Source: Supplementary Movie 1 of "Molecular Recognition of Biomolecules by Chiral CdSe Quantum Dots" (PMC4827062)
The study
The authors separate nanocrystals into d (dextrorotatory) and l (levorotatory) ensembles, cap them with the achiral ligand dodecanethiol, and test whether chiral biomolecules such as L-cysteine interact differently with the two. There are no cells or organisms in this experiment.

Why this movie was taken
It is one of two real-time recordings of the reaction with L-cysteine; this one uses d-nanocrystals and the companion movie uses l-nanocrystals. CdSe/CdS dots-in-rods deposited on a glass substrate are treated with methanol to remove dodecanethiol, then with 0.01 M L-cysteine in methanol. The signal (shown red) is the nanocrystals' own photoluminescence, recorded by confocal microscopy; its intensity depends on the ligands on the nanocrystal surface. Single panel, a square field with black side bars. The stated time resolution is 0.97 s, with reactions assessed at about 450 s; no clock or scale bar is visible in the two frames checked. It is unsure whether the methanol step is included, and when cysteine is injected.

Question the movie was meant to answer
Does the photoluminescence of d-nanocrystals change over time when L-cysteine is added, and if so how?

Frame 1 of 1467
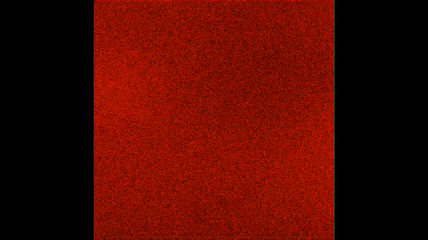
The system is a film of d-ensemble CdSe/CdS dots-in-rods on glass, with no cells present. In each particle, absorbed light creates an electron and a hole. The hole stays mainly in the CdSe core, and the pair can recombine there to emit a photon. The CdS shell and the surface ligands normally protect that emission, because under-coordinated surface atoms can trap a carrier and let its energy escape without light. Dodecanethiol, an achiral thiol, caps such sites; methanol is used to strip it, and L-cysteine can then bind the exposed metal through its thiol, with its amine and carboxylate also able to take part. The experiment asks whether this chiral ligand changes emission from d-nanocrystals, with l-nanocrystals as the comparison in the companion movie.

At the start the nanocrystals are already luminescent across the whole film, so many still recombine radiatively. Emission varies only gently, with broad stronger and weaker regions, probably from differences in particle density, focus or illumination. The fine grain is largely detector noise, and single rods are not resolved, so each region reports an ensemble average. One frame cannot show whether dodecanethiol is still bound or cysteine has arrived; this is the baseline for later change.

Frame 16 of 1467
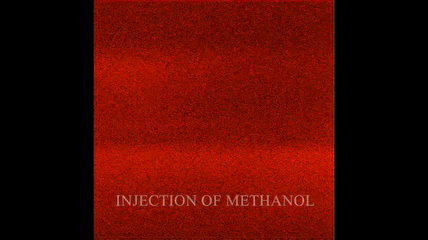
Methanol is now being added to the nanocrystal film, as the on-screen caption states, so this recording includes the ligand-stripping step, and the opening baseline most likely shows particles still capped with dodecanethiol. Emission held nearly steady at first. It then broke into dim and bright bands crossing the full width of the film, first as one narrow dim band and now as several broad ones.

These bands probably do not mark where ligands have left. If the confocal scans line by line, such bands record brief changes during a single scan, and emission recovers within the same scan, faster and more reversibly than ligand loss should allow. The likelier cause is the injection itself: arriving liquid jolts the glass, shifts focus and changes the optical path. The nanocrystals remain luminescent, and no sustained quenching from exposed surface traps can yet be separated from this disturbance. Cysteine has not been announced, so nothing here tests chirality.

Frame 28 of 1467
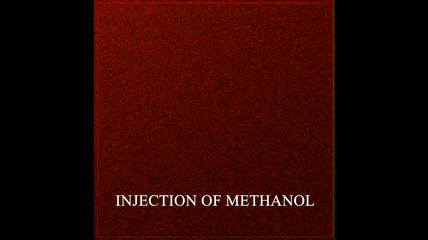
The nanocrystal film has now lost much of its emission everywhere. Unlike the earlier bands, this dimming is still present in the latest scan. Emission first kept fluctuating, then fell abruptly partway through one scan, along an edge spanning the whole film, and a few frames later every region was dim.

Methanol could cause this by pulling dodecanethiol off the particles: bare surface atoms would trap carriers, so more electron-hole pairs would recombine without light. However, the sharp, simultaneous onset fits a focus shift at least as well, since cooling, added liquid or a moved coverslip could carry the film out of the confocal plane. The remaining emission is weakest toward one corner, as a tilted sample might give, although uneven stripping or continued dimming during the scan could contribute. Both causes may be acting. Recovery without new ligand would favour focus or optics; lasting loss after refocusing would favour surface traps. No cysteine has been announced, so this is not yet a chiral response.

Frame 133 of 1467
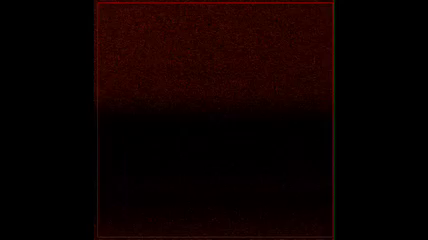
The nanocrystals did not keep dimming under methanol. Over most of this interval their emission held and even recovered slightly, including in the corner that had been weakest. No new ligand was announced during that recovery, so at least part of the earlier drop was probably optical, from focus or tilt settling after the injection. This weakens the case for ligand stripping as its sole cause, though some dodecanethiol may still have left and created surface traps.

Near the end, a faint dim band returned. The film is now dim in its upper part and almost without signal through a broad band below, with a trace of emission beyond it. Such an abrupt, straight-edged loss is unlikely to be trap quenching, which should follow the particles rather than scan lines. More likely, the film left the focal plane during one scan, perhaps as methanol evaporated or the sample was handled. The methanol caption has gone and cysteine is not announced, so this darkness is not evidence of a chiral reaction.

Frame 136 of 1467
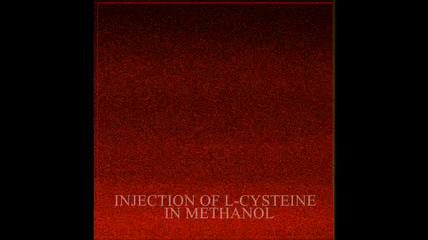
The d-nanocrystals now meet L-cysteine: the caption announces its injection in methanol, and within three frames the film goes from nearly dark to luminescent everywhere. The particles therefore stayed on the glass and could still emit, which supports an optical cause for the blackout. That loss now looks most likely to be the start of this injection, rather than methanol evaporating.

Emission climbs from very weak at the top of the field to strongest at the bottom, evenly across its width. If lines are scanned from top to bottom, this gradient records signal returning during one scan, probably as the film came back into focus. A liquid front carrying cysteine could also produce a gradient, and thiolate binding could passivate traps and brighten the particles. However, such a fast rise during injection cannot separate surface chemistry from optics. The useful test begins once emission settles: a slow, lasting drift would better indicate ligand binding, and only comparison with l-nanocrystals could make it chiral.

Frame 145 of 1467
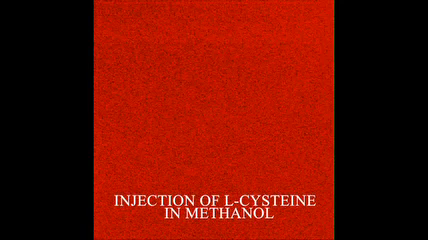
The d-nanocrystals now emit strongly and almost evenly across the film, within about nine frames of the cysteine injection. Emission did not climb steadily: it was strongest at the bottom of the field, then at the top, then at the bottom again, before the whole film brightened. These reversals weaken the earlier idea of one cysteine front crossing the film, and fit focus or optical path swinging during successive line scans as liquid arrived.

The even, bright emission suggests the film is near focus in this scan, and shows that most particles stayed attached and kept working emissive cores. Cysteine may already be binding exposed metal through its thiol. In other work, thiolates can either fill traps and brighten nanocrystals or capture holes and quench them, so the sign alone is not diagnostic. Some of this brightening could be rapid passivation, but refocusing could produce it too. One even scan straight after such large swings is too short to count as a settled starting point for any slower, ligand-driven change.

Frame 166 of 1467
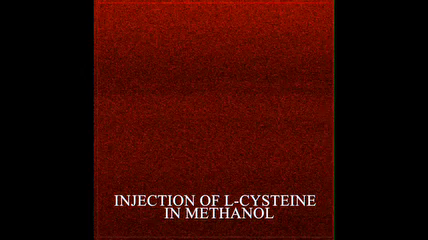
The d-nanocrystals lose most of their emission a second time. The film stayed bright through frame 159 while transient dim bands came and went; by frame 163 every region had dimmed, and emission is now lower still, weakest toward the bottom of the field. The injection disturbance has therefore not passed.

L-cysteine could be responsible: bound as a thiolate, it can capture the hole before it recombines with the electron, and exchange of remaining dodecanethiol could expose traps. But the film behaved much the same under methanol alone, with shifting bands followed by a sharp drop, so cysteine is not needed to explain this one. Full-width bands persist in the dim film, which favours continuing movement or defocus, probably with some surface quenching hidden beneath. Partial recovery, as after methanol, would support optics; a stable or slowly deepening loss would make ligand-driven quenching more plausible.

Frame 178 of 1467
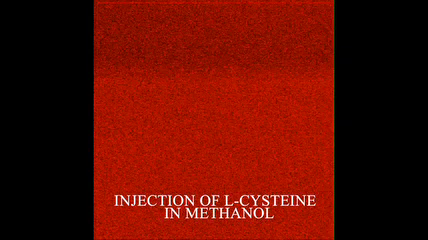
The d-nanocrystals regain strong emission, so their second dimming was not lasting quenching. The film first fell almost to darkness by frame 168, then was luminescent again throughout by frame 172. It is now bright except for a dimmer strip at the top of the field, which ends at a straight edge across the full width. Damaged cores or a stable layer of hole-capturing thiolate should not reverse this quickly, so the recovery favours focus or optical path shifting as liquid settles. The edge fits emission jumping partway through one line scan better than a boundary between reacted and unreacted particles.

L-cysteine may still be binding underneath. Filling surface traps through its thiol could contribute to the brightening, but passivation alone would not readily explain the near-blackout just before it. Most particles evidently remain attached and emissive. Because the level is still swinging, it gives neither a reaction rate nor a chiral effect; a steady film is needed first.

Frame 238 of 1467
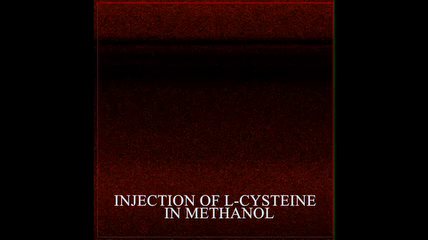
The d-nanocrystals hold strong, even emission for a while after L-cysteine arrives, then lose it a third time. The dim strip is gone by frame 181, and the whole film brightens by about 8% and stays steady through frame 208. Cysteine had therefore not strongly quenched the particles by then. The gentle rise could be thiolate filling surface traps, or simply better focus, and a plateau this short cannot separate the two.

Bands return from frame 211. Emission falls across the film by frame 229, springs back to most of its bright level at frame 232, then collapses between frames 235 and 238. It is now nearly gone through a broad band, with weak signal above and below it. A rebound within about three frames, and a sharp dark line across the film, are too abrupt for cysteine to bind, leave and rebind across the ensemble. Renewed liquid movement or defocus remains likelier, perhaps from another addition or evaporating methanol, although some quenching could lie beneath. Recovery toward the plateau would again argue against lasting surface damage.

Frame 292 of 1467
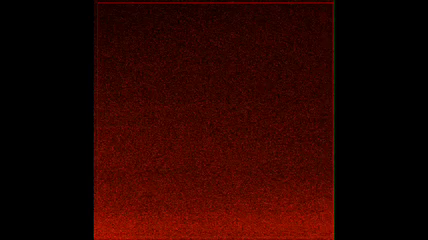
The d-nanocrystals fade almost to darkness, then abruptly send light to the detector again. The near-black band seen at frame 238 fills in by frame 247, leaving weak, fairly even emission. From there the film declines to near-dark at frame 283, about a fifth of its frame 247 level, but not smoothly: it brightens again near frames 259 and 271 on the way down.

The downward trend could include a surface reaction, with cysteine thiolate capturing holes or displaced dodecanethiol leaving traps, but the two rebounds show that focus or liquid depth is still moving. At frame 286 light returns within three frames, as slanted bright and dark regions that do not follow the scan lines; at frame 289 it is cut off at a straight edge; by frame 292 every region is lit, weakly at the top of the field and strongly at the bottom. Quenching that deep would not readily reverse so fast. Slanted shapes suggest moving liquid, or a shadow or beam crossing the field, perhaps while the operator added liquid or refocused.

A slow fade is therefore not enough to show ligand binding here; the change must also survive refocusing. Cysteine may still be binding, but its effect remains hidden.

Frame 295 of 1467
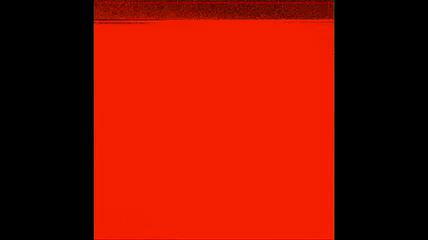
The film now sends more light to the detector than it can measure, so this jump cannot be read as nanocrystal chemistry. Within three frames, nearly the whole field goes from a weak gradient to a flat, grainless maximum. The lost grain indicates saturation, which hides any real differences between particles. A dim strip remains at the top, and the change to full signal takes only a few scan lines. L-cysteine filling surface traps across the ensemble should not produce so straight and abrupt a step.

Possible causes are room light leaking in, a change in gain or laser power, or refocusing onto a strong reflection or the film itself. Real emission may contribute, but its share is unknown. This also weakens my reading of frame 292: the brightening there may have been stray light or an instrument change beginning, not recovered emission, so it no longer firmly rules out quenching during the slow fade. That test must wait until the signal returns to measurable range.

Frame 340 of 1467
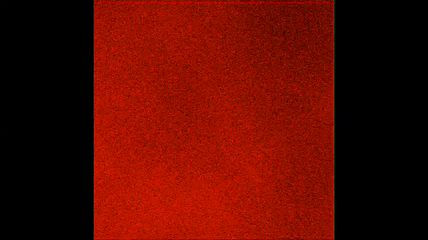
The d-nanocrystal film is back in measurable range and now fades in a pattern that belongs to the sample rather than to the scan. A last dim band crosses it at frame 298, and parts are clipped again at frames 304 and 307. From frame 307 irregular, smooth-edged dim patches appear, deepest in the upper right corner, and they stay in place through frame 340 while the whole film dims. Stray light would be unlikely to make such fixed patches, so much of this signal is probably nanocrystal emission. The patches may reflect uneven particle density, local loss of particles, or liquid drying unevenly.

The fade comes in steps, without full-width bands. Displayed emission falls by about a fifth from frame 310 to 322, holds within about 3% until frame 337, then starts to fall again. Cysteine thiolate capturing holes, or dodecanethiol loss exposing traps, could contribute, but a single surface reaction should not pause, so focus or liquid depth is probably still involved. The patch edges soften as they dim, as slow defocus would cause, and photobleaching is possible. The fade is a candidate for quenching, not yet proof.

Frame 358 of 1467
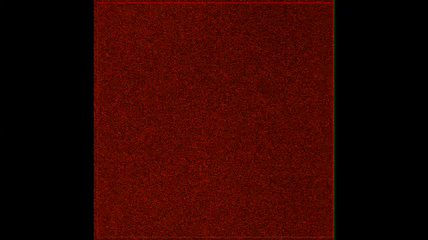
The d-nanocrystal film keeps losing emission, now everywhere, but not at one steady rate. Most of the drop comes between frames 340 and 349. Emission then holds roughly level through frame 355 and falls again by frame 358, leaving a weak but measurable signal. A single surface reaction running toward completion should slow smoothly, so the pause and second drop suggest that focus or liquid depth is still contributing.

The regions also become more alike: the bright lower left loses the most, and the dim upper right corner now barely stands out. If cysteine thiolate captured holes equally in every particle, emission should fall by the same fraction everywhere and the relative pattern should survive. Its flattening fits defocus blur, or signal nearing a background floor, although faster quenching or bleaching where emission was strongest is possible. Ligand-driven quenching thus remains plausible but is not strengthened; it would need to persist after refocusing.

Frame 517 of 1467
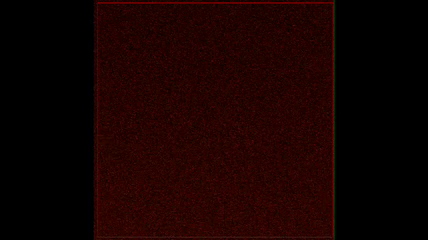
The d-nanocrystals settle into their longest weakly emitting state so far, but they do not get there in one direction. Emission falls sharply by frame 385, partly rebounds across the whole film at frame 411, drops again by frame 437, then creeps down to a faint signal by frame 517. The rebound means at least part of the earlier loss was reversible, as focus or liquid depth would allow.

The slow, band-free decline after frame 437 is a better candidate for quenching: cysteine thiolate may capture holes, or lost dodecanethiol may leave traps. Photobleaching under repeated scanning, gradual detachment of particles or steady defocus would look similar. The top of the field stays slightly dimmer than the bottom through many scans, so this gradient probably reflects tilt or uneven coverage.

My frame 358 suggestion that emission was nearing a background floor now looks wrong, since it fell well below that level. Refocusing remains the missing test.

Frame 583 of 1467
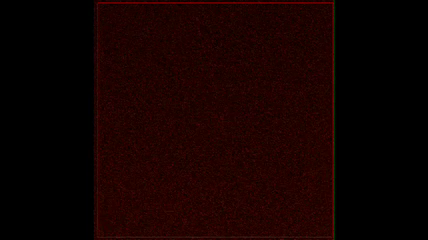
The d-nanocrystals stay in their weakly emitting state and end this interval a little fainter than they began. Emission rose modestly across the whole film at frame 528, then slipped back through frame 550 and was very low from frame 561 on. The rise is small, but it fades over several samples, so it is probably more than noise. Irreversible loss, such as bleaching or detachment, would not produce it, so a small shift in focus or liquid depth probably still rides on the decline. Partial filling of traps by thiolate is possible, though it would have to be undone quickly.

The persistent dimness still fits hole capture by bound cysteine or traps left by lost dodecanethiol. The weak top-to-bottom gradient survives, so some signal above background probably remains. If each movie frame is one 0.97 s scan, about 430 s have passed since cysteine was announced, close to the study's assessment time. Even so, this low level cannot be assigned to quenching without refocusing, or to chirality without the l-nanocrystals.

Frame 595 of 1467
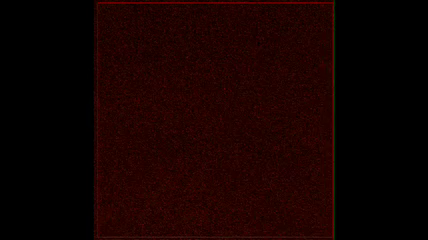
The d-nanocrystals appear to emit more strongly again, but only briefly. A slight rise at frame 586, strongest at the bottom of the field, is followed at frame 589 by signal about three times the faint level across the whole film, though only about half that of frame 145. Most of it has gone by frame 592, and the film is back near its earlier faint level by frame 595. Cysteine thiolates would be unlikely to leave and rebind across the ensemble within about ten frames, so the pulse is not readily explained by ligand exchange.

Its pattern does not match the film. During the pulse the right side is about a quarter brighter than the left, whereas in the patchy film of frames 310 to 340 the right side was about a fifth dimmer. Stray light entering from one side is therefore at least as likely as a sweep through the focal plane, although a tilted film being refocused could also give a one-sided bias. Unlike the earlier saturated episode, the grain remains visible.

If this is real emission, many particles are still attached and luminescent, and the faint state was at least partly defocus. With its source uncertain and its duration so short, the pulse cannot measure how much quenching has occurred.

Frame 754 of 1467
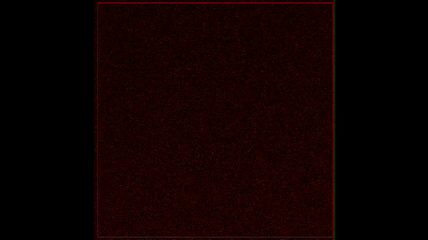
The d-nanocrystals return to their faint state and keep losing emission, slowly and without visible rebound, down to the dimmest steady level so far. Once the tail of the pulse has gone by frame 601, the displayed signal falls by about a fifth, spread over about 150 s if each frame is one scan. The loss affects the whole film with no bands, and the gradient from dim top to slightly brighter bottom persists.

Liquid jolts cannot easily explain so smooth a fade. Cysteine thiolates gradually capturing holes, or traps left as dodecanethiol leaves, could do so, as could photobleaching, particle detachment or slow focal drift. Because the signal is still falling, frame 595 had not reached the detector floor, although part of what remains may be background.

The rightward bias of the pulse has gone and the film has resumed the gradient it had before, so the pulse left no lasting trace, as passing stray light would not. It is weak evidence that the particles remain brightly luminescent, leaving lasting quenching open but unproven.

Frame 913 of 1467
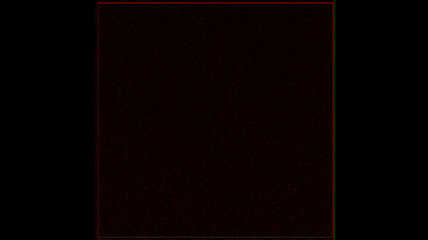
The d-nanocrystals lose about half of their remaining displayed emission, and no region recovers. The fade runs through the whole interval, from the faint light at frame 754 to near-dark at frame 913, without bands, steps or rebounds. It is proportionally about three times faster than in the interval before, so most of the light at frame 754 was above the detector floor. The dim-top gradient keeps the same proportion, which means every region lost about the same fraction.

An equal fractional loss is what cysteine thiolate capturing holes throughout the ensemble would give. Photobleaching under even illumination, or slow defocus of a film whose patches have already blurred away, would give it too. A fade that speeds up is not what a surface reaction running out of free sites should show, although an offset in the displayed brightness could exaggerate this. If each frame is one scan, about 750 s have passed since cysteine was announced. Loss continuing well beyond the 450 s assessment time makes a slow process such as bleaching or drift a probable contributor, though slow ligand exchange is possible. The near-darkness alone does not show a chiral response.

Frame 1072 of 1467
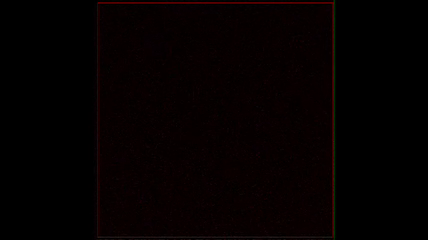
The d-nanocrystals stay almost dark to the eye but keep losing light, by a little over a third of what was left at frame 913. The fall keeps one direction through the whole interval, with no rebound or banding, and it slows without stopping. Frame 913 was therefore still well above the detector floor. Slow filling of surface sites by hole-capturing cysteine thiolate could leave such a tail, as could bleaching, particle detachment or focal drift.

The film shows no spontaneous recovery over roughly 150 s, if each frame is one scan. That makes the repeated focus swings seen earlier a poorer description of this late phase, but a film drifting steadily out of focus would look much the same. The dim-top gradient persists in proportion, so all regions are still fading together, and the little light that remains can still report a change. It says nothing specific about chirality.

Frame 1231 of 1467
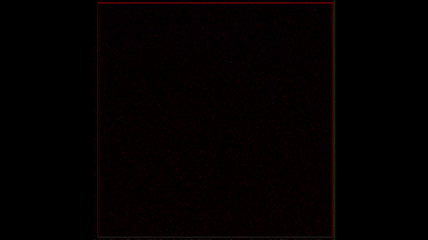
The d-nanocrystals remain almost dark, with no rebound, bands or lasting new pattern, yet the fade has not ended. The average over the whole film falls by a further quarter or so between frames 1072 and 1231, more slowly than before. The loss is hard to see against the grain, but it keeps the same direction. Whatever is removing the emission is slowing rather than finished.

If each frame is one scan, about 1,060 s have passed since cysteine was announced. Such lasting and deepening darkness is what stably bound, hole-capturing cysteine thiolate or permanent surface traps would give, since neither should reverse without new ligand. Bleached or detached particles, or a film drifting further out of focus, would fade in the same way, so persistence does not choose between them. A loss still continuing after so long suits cumulative light damage or drift at least as well as simple binding, but slow ligand exchange is possible. Refocusing on the film could expose defocus, but only the l-nanocrystals under matched conditions could show whether handedness matters.

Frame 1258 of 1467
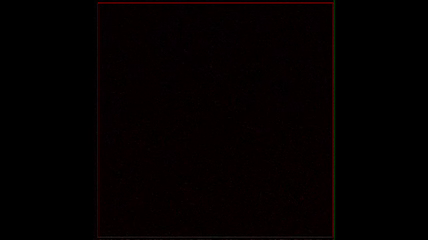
The d-nanocrystals stay almost dark, and nothing in the film marks a new reaction step. The average signal is unchanged between frames 1231 and 1258. The faint grain in the lower half thins by frame 1240, but with the average steady this is video compression rather than further quenching by cysteine. At the slow rate of the preceding fade only a few per cent would be lost over so few frames, so the pause does not show that the fade has ended.

The remaining light is too weak to resolve small changes at the particle surface over this interval. Cysteine could still be exchanging with remaining dodecanethiol, or binding could be complete, and both would look the same here. The absence of any rebound fits lasting hole capture or surface traps, but equally bleaching, detachment or a film resting out of focus.

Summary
Each CdSe/CdS dot-in-rod emits when an electron and hole recombine in its core. Surface ligands influence that emission: thiols can fill traps, while bare sites or bound thiolates can capture carriers and quench it; in other work, a mercapto-acid ligand takes holes from CdSe/CdS dots [PMC6013914]. Times below assume one 0.97 s scan per frame, and brightness is as displayed.

The d-nanocrystals emitted across the film at the start. Methanol addition, captioned by about 16 s, brought banding, a sharp dimming and slight recovery. L-cysteine was announced at about 132 s. Emission then swung repeatedly between bright and dark until about 285 s, when the detector saturated. Full-width bands and rapid reversals point mainly to focus, liquid movement or stray light. From about 300 s the film faded in steps, with a rebound near 400 s and a brief one-sided pulse near 570 s that may be stray light. It then dimmed smoothly, about tenfold between frame 595 and the end at about 1,420 s. It looked near-black from about 885 s but was still slowly losing light, and nothing recovered. Hole capture by cysteine could explain this loss, but so could bleaching, detachment or defocus.

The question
The movie answers this partly. Emission from d-nanocrystals does change after L-cysteine: it is strong at frame 145, faint at frame 595 (about 445 s after the announcement) and almost absent by frame 1258. The net direction is a deep, lasting loss, smoothest from frame 601 onward.

The companion movie of l-nanocrystals gives a comparison. It also shows blackouts and sudden steps around the injections, then a gentler fade with its bright patches still visible late on. Relative to the film late in methanol, d-emission is about 37% at 450 s after the cysteine caption and 6% at about 1,060 s; l-emission is about 74% and 42%. That is the direction expected if L-cysteine quenches d-nanocrystals more.

The cause is still not clear. There is one film of each kind, focus shifted in both, and no refocusing test or cysteine-free control is shown. The first 25 or so frames of the companion movie are the same footage as this movie's opening, which runs on unbroken only here, so they are not an independent l-baseline. Neither quenching, its rate nor its dependence on handedness can be established from these recordings alone.

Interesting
First, the film was about a third brighter on a steady plateau soon after cysteine arrived (frames 181 to 208) than at the opening. Thiolate may briefly fill surface traps before any quenching. Confidence is low, because focus had just been shifting. Emission lifetimes under autofocus would test it: passivation should lengthen them, whereas focus should leave them unchanged.

Second, fixed dim patches visible from frames 307 to 340 lost contrast as the film dimmed: sideways variation fell from about 9% to 2% by frame 385, while emission fell by about 70%. Contrast rose again with the rebound near frame 409. Equal quenching of every particle should preserve such a pattern, so I am fairly confident that defocus contributed to this step. The cause of the patches is unknown; electron microscopy of the same area would show coverage.

Third, the late fade continued well beyond the 450 s assessment time and sped up proportionally after about frame 754. It could be slow ligand exchange or light-driven damage, to which CdSe/CdS dots without an outer ZnS shell are known to be prone [PMC6251909]; confidence is low. Comparing continuously and rarely illuminated areas, with and without L- or D-cysteine, on both nanocrystal ensembles, would separate light, chemistry and handedness.

